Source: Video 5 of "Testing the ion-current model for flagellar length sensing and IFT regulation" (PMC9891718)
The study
The authors measure and manipulate calcium in the flagella of the biflagellate green alga Chlamydomonas reinhardtii and quantify intraflagellar transport (IFT), the motor-driven transport that supplies material to flagella. They test a model in which calcium entering the flagellum reports its length and controls IFT entry.

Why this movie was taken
It is the control in a set that also includes a calcium-channel mutant (ppr2), EGTA-treated cells and CaCl2-treated cells. The cell is a fla3 mutant rescued with KAP-GFP, a GFP-tagged subunit of the kinesin-2 motor used in IFT; no EGTA or extra CaCl2 was added. The single grey-scale channel shows KAP-GFP: brighter means more tagged motor subunit. Live TIRF imaging was done during flagellar regeneration after pH shock, with cells on poly-lysine-coated glass under agarose. One panel, 20 frames per second, played in real time; the file contains repeated frames. No printed clock. Scale bar 5 µm.

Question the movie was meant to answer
How does the kinesin-2 signal behave along the flagella of a control cell, in brightness, frequency and speed of any movement?

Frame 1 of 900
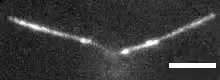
Two flagella extend from one Chlamydomonas cell, each an axoneme of microtubule doublets wrapped in membrane. Flagella cannot make protein, so tubulin and other parts must come from the cell body. IFT trains assemble at the basal bodies, and heterotrimeric kinesin-2, whose KAP subunit carries the GFP here, pulls them along the doublets to the tip. Other work puts this run near 2 µm/s; dynein returns the trains, while in Chlamydomonas much of the kinesin-2 drifts back by diffusion. In the ion-current model, a longer flagellum admits more calcium, which restrains IFT entry. This untreated cell supplies the baseline train size, frequency and speed.

Both flagella are already loaded with motor. Each measures roughly 11 µm against the scale bar, close to full length, so regrowth is probably well advanced. KAP-GFP is concentrated unevenly: one flagellum has a compact cluster partway out and a longer bright stretch toward its tip, while the other has a cluster near its base and a larger one farther out. These are probably trains or groups of trains, and the fainter signal between them may include diffusing motor. A single frame cannot show which are moving. The cell body looks dim because TIRF excites only what lies close to the glass.

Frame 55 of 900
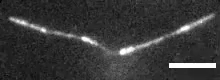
Kinesin-2 is hauling trains from base to tip in both flagella. In one flagellum, the large KAP-GFP cluster a few micrometres out runs about 3.7 µm toward the tip in 1.7 s, or 2.2 µm/s; in the other, the proximal cluster covers about 4.3 µm at 2.5 µm/s. These rates use the 20 captured images per second: one file frame in three is a repeat, so 30 file frames make one second. The sustained outward travel fits anterograde IFT, not diffusion, and matches the roughly 2.1–2.6 µm/s measured for IFT proteins and kinesin-2 in other Chlamydomonas work [PMC5662288, PMC7652414].

The bright cluster now partway along that second flagellum is a new train: it emerged nearer the base, brightened and followed the first outward at a slower 1.7 µm/s or so, so entry continues. In the other flagellum, a smaller group also moves out, while a strong signal persists near the base. That basal cluster, earlier called a probable train, looks more like a replenished pool of motor waiting or loading. The large train dims partway and stays visible, perhaps because motors spread out or its height above the glass changes. Flagellar length is unchanged.

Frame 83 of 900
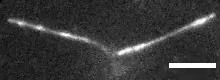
Kinesin-2 now releases part of the basal pool in one flagellum as a train. The KAP-GFP there stays compact for about half a second, then stretches tipward and resolves into two clusters, the outer about 1.5 µm ahead of the one still at the base. This supports a loading site where motors collect before leaving in bursts, though calcium's role cannot be read from this signal.

Ahead of it, the large train advances about 1.7 µm and is now near the tip, still bright. Its roughly 1.8 µm/s compares with 2.3–2.7 µm/s for two trains in the other flagellum, where the leader is little more than 1 µm from the tip. The smaller group behind the large train fades, perhaps through motor detachment or spreading. A new spot between the other flagellum's two trains has no traceable origin. That flagellum's dim base may reflect less motor or a bend away from the glass.

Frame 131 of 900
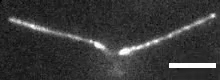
Kinesin-2 is finishing one round of deliveries and starting another. In the flagellum with the large train, KAP-GFP reaches the tip within about half a second, condenses into a small spot and weakens. A dimmer cluster then separates from the tip and moves about 1.5–2 µm toward the cell body in half a second, near 3 µm/s, before fading. That is the speed reported for dynein-driven retrograde trains; retrograde kinesin-2 is seen only occasionally, because most motor leaves the train at the tip and diffuses [PMC5662288]. Here most motor probably disperses and some perhaps rides back. The basal pool stays bright while small clusters leave it; the foremost covers about 3.7 µm in 1.5 s, 2.4 µm/s, and fades along the way.

In the other flagellum, the trailing train advances about 3.7 µm at a similar speed. After a dim interval at the base, a much brighter cluster appears and moves outward behind a small spot. Release therefore seems uneven in size, resembling the avalanche-like injection reported elsewhere. The dim stretch between this cluster and the cell body persists, making a lift off the glass more likely there, so the train probably assembled before becoming visible.

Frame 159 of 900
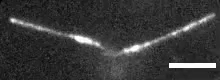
Kinesin-2 is now launching large loads in both flagella. In the flagellum with the basal pool, KAP-GFP barely shifts for about 0.4 s, then the bright mass slides outward, ending about 1 µm from where it began and leaving a dimmer base. This is stronger evidence for accumulation followed by release than the small clusters seen earlier. One of those clusters, already midway out, travels a further 2 µm or so at about 2.2 µm/s, while the tip spot from the previous large train fades, as expected if its motors disperse.

In the other flagellum, the large new train advances about 1.9 µm at the same rate. It closes up with the small spot ahead, lengthens and trails fainter clusters. Perhaps several trains are moving nose to tail, although better contact with the TIRF field could also make it look larger. The older trailing train reaches the tip and ends as a compact spot; no bright return train is visible, so most motor probably detaches there.

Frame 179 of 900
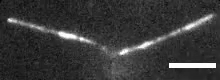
Kinesin-2 is carrying the large loads outward while motor gathers again behind one of them. In the flagellum with the dim base, the brightest KAP-GFP mass advances about 1.5 µm in 0.7 s, or 2.3 µm/s. A small cluster follows at nearly constant spacing, its gap becoming clearer, and the stretch behind darkens. This supports the nose-to-tail reading: separate trains moving at matched speed, since a fixed patch of better TIRF contact would not travel.

In the other flagellum, the released mass covers about 1.2 µm, near 2 µm/s, and loses some brightness. The cell also shifts slightly, so the speed difference may not be real. A compact cluster now sits at the base, separated from the departing mass by a dimmer gap; the loading site is probably refilling within less than a second, although some motor may simply have stayed behind. Farther out, smaller clusters advance and blur into a long stretch near the tip, perhaps overlapping trains. The opposite tip's spot flickers without a clear trend, and no bright cluster returns.

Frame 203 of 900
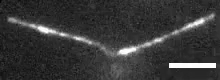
Kinesin-2 keeps hauling its large load up one flagellum while the other refills its basal pool. The brightest KAP-GFP mass advances about 2.2 µm in 0.8 s and separates into a large leader and a smaller cluster close behind. The known follower keeps pace, both at roughly 2.7–2.9 µm/s, so the mass probably held several trains too close together to resolve earlier. Further back, faint signal near the dim base moves outward and brightens into another cluster, as expected if motor enters unseen where the flagellum lies off the glass. The tip spot from the earlier delivery fades.

In the other flagellum, the basal pool brightens and lengthens tipward but does not detach. This growth favours fresh recruitment over leftover motor, perhaps building another release. The mass launched before it weakens and breaks into small clusters, probably through dispersal or motor loss, making its speed hard to follow. The distal stretch edges about 1 µm closer to the tip.

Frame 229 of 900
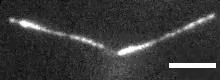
Kinesin-2 has brought its largest load in one flagellum to within about 2 µm of the tip, still bright, after a steady run of about 2.2 µm in 0.9 s, or roughly 2.5 µm/s. A small cluster just ahead moves slightly faster, near 2.8 µm/s, and becomes the discrete spot now at the tip. The follower keeps its spacing at first, then drops back and fades into the load's lengthening tail, so the matched speed noted earlier does not hold; slightly unequal train speeds or motor loss from the follower could explain this. Behind them, a beaded row of KAP-GFP emerges from the dim base, so small trains keep entering after the large one.

In the other flagellum, the basal pool feeds outward without detaching. Its front advances almost 2 µm while the base stays bright, suggesting that recruitment keeps pace with departure, giving overlapping trains rather than one clean release. The distal stretch thins and dims, probably through dispersal at or near the tip. No bright return train is evident.

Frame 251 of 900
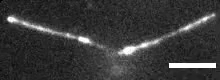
Kinesin-2 delivers its largest load to one flagellar tip and stops there. The front of the load covers just over 1 µm in under 0.5 s, near 3 µm/s, then stays fixed while its tail closes in, so the long KAP-GFP streak condenses into a tip spot that is smaller by the end. Motors are probably leaving the train where the doublets end and dispersing as the load is remodelled; no bright cluster returns. A smaller train behind moves tipward into this region.

Nearer the base of that flagellum, the beaded row gathers into one bright cluster, its rear edge moving about 2 µm/s and its front somewhat slower, as if trains bunch up while some beads run ahead.

In the other flagellum, the basal pool holds for about 0.3 s, then its bright core slides about 0.5 µm outward, leaving only weak signal at the base. The continuous feeding noted earlier thus ends in detachment after all, supporting accumulation followed by release.

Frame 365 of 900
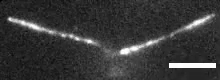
Kinesin-2 completes another delivery in one flagellum while smaller loads follow it. Over about 3 s, the bright KAP-GFP cluster resolves into two trains roughly 1 µm apart; the leader runs near 2.5 µm/s to the tip while its follower starts off at about 2 µm/s. The leader dims and brightens on the way without slowing, so brightness is a poor guide to motor activity here. The older tip spot persists for a little over 1 s, then weakens before the leader arrives, as expected if motors disperse from the tip between deliveries. Behind, the large load gives way to a beaded series of smaller trains from the dim base, so entry continues in smaller doses.

In the other flagellum, the detached mass travels at about 2 µm/s and reaches the distal third. The basal pool is bright again within about a second and stays so as further clusters leave. Complete emptying is therefore not needed for release, which qualifies the accumulate-then-detach reading: recruitment probably nearly matches departure here.

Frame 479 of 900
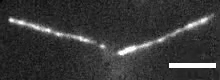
Kinesin-2 settles into a quick succession of modest trains in the flagellum with the dim base, in place of one dominant load. At least four KAP-GFP clusters emerge there over 3.8 s, roughly one a second. One already under way runs about 7 µm at 2.4 µm/s, and two later ones keep to about 2.5 µm/s. The newest already appears compact close to the cell body, supporting the view that trains assemble before reaching the better-lit part. The tip spot brightens and dims repeatedly without building up, so motor probably leaves it about as fast as trains deliver it.

In the other flagellum, the basal pool breaks into spaced clusters after about 1.2 s, is compact and bright again within another second, then stretches outward. Recruitment thus remains rapid after partial release. Midway out, a small spot holds nearly still for about 2 s while a larger cluster continues tipward; it may be stalled motor, a patch closer to the glass, or successive trains passing the same place.

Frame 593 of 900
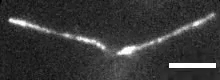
Kinesin-2 carries one train along nearly the whole flagellum with the dim base. The compact cluster that sat near the cell body becomes bright KAP-GFP within about 0.7 s, then covers the rest of its 9 µm run by 3.5 s, averaging 2.6 µm/s. It reaches the tip region, where it blends with motor left by the preceding delivery; that tip spot has stayed bright for about 2 s, so arrivals can briefly outpace dispersal. Since the cluster became this train, preassembly near the base gains support. Smaller trains follow, and a beaded row now extends back almost to the cell body.

In the other flagellum, the basal pool stretches and sheds clusters, then compacts and ends brighter, so recruitment again overtakes departure. The midway spot recurs at the same place throughout these 3.8 s, its brightness varying as trains cross it. This favours a fixed patch of better illumination or stalled motor, although trains passing about once per second could mimic it. Flagellar length remains unchanged.

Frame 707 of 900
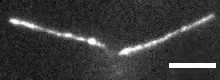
Kinesin-2 hauls a large load almost the full length of the flagellum with the dim base. The beaded row there bunches within about half a second into a bright KAP-GFP mass, which lengthens into a leading train with smaller ones trailing and runs at about 2.6–2.7 µm/s. The tip weakens over about 2 s, then brightens as this train arrives, supporting loss of motor between deliveries. Behind it, new clusters keep appearing where the dim base meets the well-lit shaft, and a bright zone holds still there while trains move on from it. Better contact with the glass probably exaggerates the brightness there.

In the other flagellum, the basal pool sheds a cluster at about 2 µm/s, shrinks, refills within half a second and stretches again. A distal train moves at about 2.3 µm/s and leaves a brief tip spot. The midway place stays brighter than the shaft beyond it for most of this time, and trains cross it without stopping; no separate spot remains by the end. A patch closer to the glass therefore explains it better than stalled motor.

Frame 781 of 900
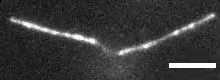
Kinesin-2 completes a well-resolved delivery in the flagellum with the basal pool. An elongated KAP-GFP train midway out covers about 3.9 µm in 1.4 s, near 2.8 µm/s, and brightens the tip on arrival; the tip dims again within about 0.4 s, faster than after several earlier deliveries. Motor probably disperses as the train is remodelled, and no bright return cluster appears. Smaller trains follow behind it.

At that base, the pool breaks into spaced clusters, is bright and compact again within about half a second, then sends another cluster outward at roughly 2 µm/s. This time it ends smaller and dimmer, so departure has briefly outpaced recruitment.

In the other flagellum, trains keep leaving a bright zone beside the dim base, at about 2.5–2.7 µm/s, yet the zone itself barely moves. That strengthens the suspicion that glass contact exaggerates brightness there, although motor could also be queuing. Its tip flares as a train arrives, then weakens.

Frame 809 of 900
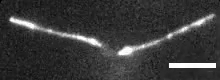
Kinesin-2 is piling up at the base of one flagellum faster than it leaves. The basal KAP-GFP pool stretches at first, then within about half a second compacts and swells into one of the largest accumulations so far, about 1.6 µm long. Its cell-body side stays put while its front extends, so it has not detached. The small pool seen last time was only a brief deficit, and this is probably loading before another large release. Trains ahead are not held back: one midway runs at roughly 2.3–2.7 µm/s, and a distal one nears a tip that is dimming.

In the other flagellum, a train reaches the tip at nearly 3 µm/s, and followers close in to fill the last 2.5 µm or so while the shaft behind thins. The bright zone near its base extends about 0.6 µm toward the cell body as a cluster appears there. This could be entering motor, but since both bases brighten together, the cell settling closer to the glass may contribute.

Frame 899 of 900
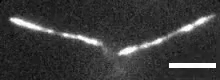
Kinesin-2 makes the release that the swollen basal pool foreshadowed. Within 0.5 s the pool stretches to about 2.6 µm, then sheds a large KAP-GFP train with a leader ahead. The train covers about 6 µm in its last 2.2 s, near 2.8 µm/s, while its leader reaches roughly 3.1 µm/s. The base shrinks, is compact again within about 0.6 s, feeds another train at about 2.5 µm/s and ends enlarged. The swelling was therefore mostly real loading, since the motor left as trains; a cell settling onto the glass would not explain that.

In the other flagellum, the bright zone launches a cluster that covers about 8 µm at 2.8 µm/s and joins the distal accumulation. That stretch lengthens to over 3 µm, so arrivals outpace dispersal for now.

This control cell thus sends trains of uneven size about every 1–1.5 s at roughly 1.7–3.1 µm/s, with hardly any visible return of motor and no visible growth. How calcium sets that entry needs the treated cells and ppr2.

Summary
Kinesin-2 carries IFT trains from the base to the tip of each flagellum, supplying material that the flagellum cannot make itself. Over about 30 s (900 file frames, one in three a repeat), KAP-GFP clusters repeatedly leave the basal region and move outward in both roughly 11-µm flagella. In one, a basal pool builds up, releases motor at about 5 and 8 s, and often refills within a second. It swells again near 27 s, then sheds a large train. The other flagellum launches a large load at about 4–5 s, which reaches the tip by 8 s, then mostly sends smaller, closely spaced trains, with another large load crossing at about 20–24 s. Its base is dim, probably because it lifts off the glass.

Tip spots flare on arrival and fade within about 0.4–2 s. Only one dim cluster is seen moving inward from a tip, so most motors probably detach and diffuse back, as known from other work [PMC5662288]. By 30 s, motor fills long distal stretches in both flagella. Length does not visibly change, as expected for slow, late regrowth over so short a time.

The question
The movie answers this well for one cell. Kinesin-2 moves outward in discrete trains at about 1.7–3.1 µm/s, averaging 2.1 µm/s in one flagellum and 2.5 µm/s in the other (1–899). This agrees with the 2.1–2.6 µm/s measured for IFT proteins and kinesin-2 elsewhere [PMC5662288, PMC7652414]. The rates assume 20 captured images per second. About 0.7–0.9 trains pass a given point each second, though merging and splitting make that count approximate. Train brightness varies widely: large loads (159–251) alternate with beaded rows of small trains (365–593). TIRF depth affects brightness, especially near the dim base, and the brightest loads saturate the display, so their sizes are underestimated. Mean signal rises slightly in both flagella by the end (899), so bleaching does not dominate. One cell gives a baseline without variability, and KAP-GFP reports neither calcium nor length control; those need ppr2 and the treated cells.

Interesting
The basal pool releases trains without always emptying and usually recovers within a second (251–365, 781–899). Recruitment may nearly match departure, with large releases following an excess. I am fairly confident of the pattern, less so of the mechanism. Bleaching the pool and measuring recovery alongside a tagged IFT protein would separate fresh recruitment from leftover motor.

A dim KAP-GFP cluster leaves one tip just after a large delivery and moves inward at about 3 µm/s (101–125), the speed of dynein-driven return. Some kinesin-2 may ride back instead of diffusing. Confidence is moderate for the movement, low for the cause. Imaging KAP together with a dynein subunit would test it.

Trains sometimes bunch, split or fall out of step (203–251, 593–707). Unequal speeds or crowding could reshape loads after entry, so brightness downstream may not report injection size. Confidence is moderate, since diffraction can blur neighbours together. Two-colour, higher-resolution tracking of trains would test it.

Fixed bright places appear along both flagella and last for many seconds while trains cross them at speed; one midway spot lasts about 11 s (391–720), and another holds beside the dim base (650–810). They are probably patches held closer to the glass rather than stalled trains. Confidence is moderate. A membrane marker to report distance from the glass would help.

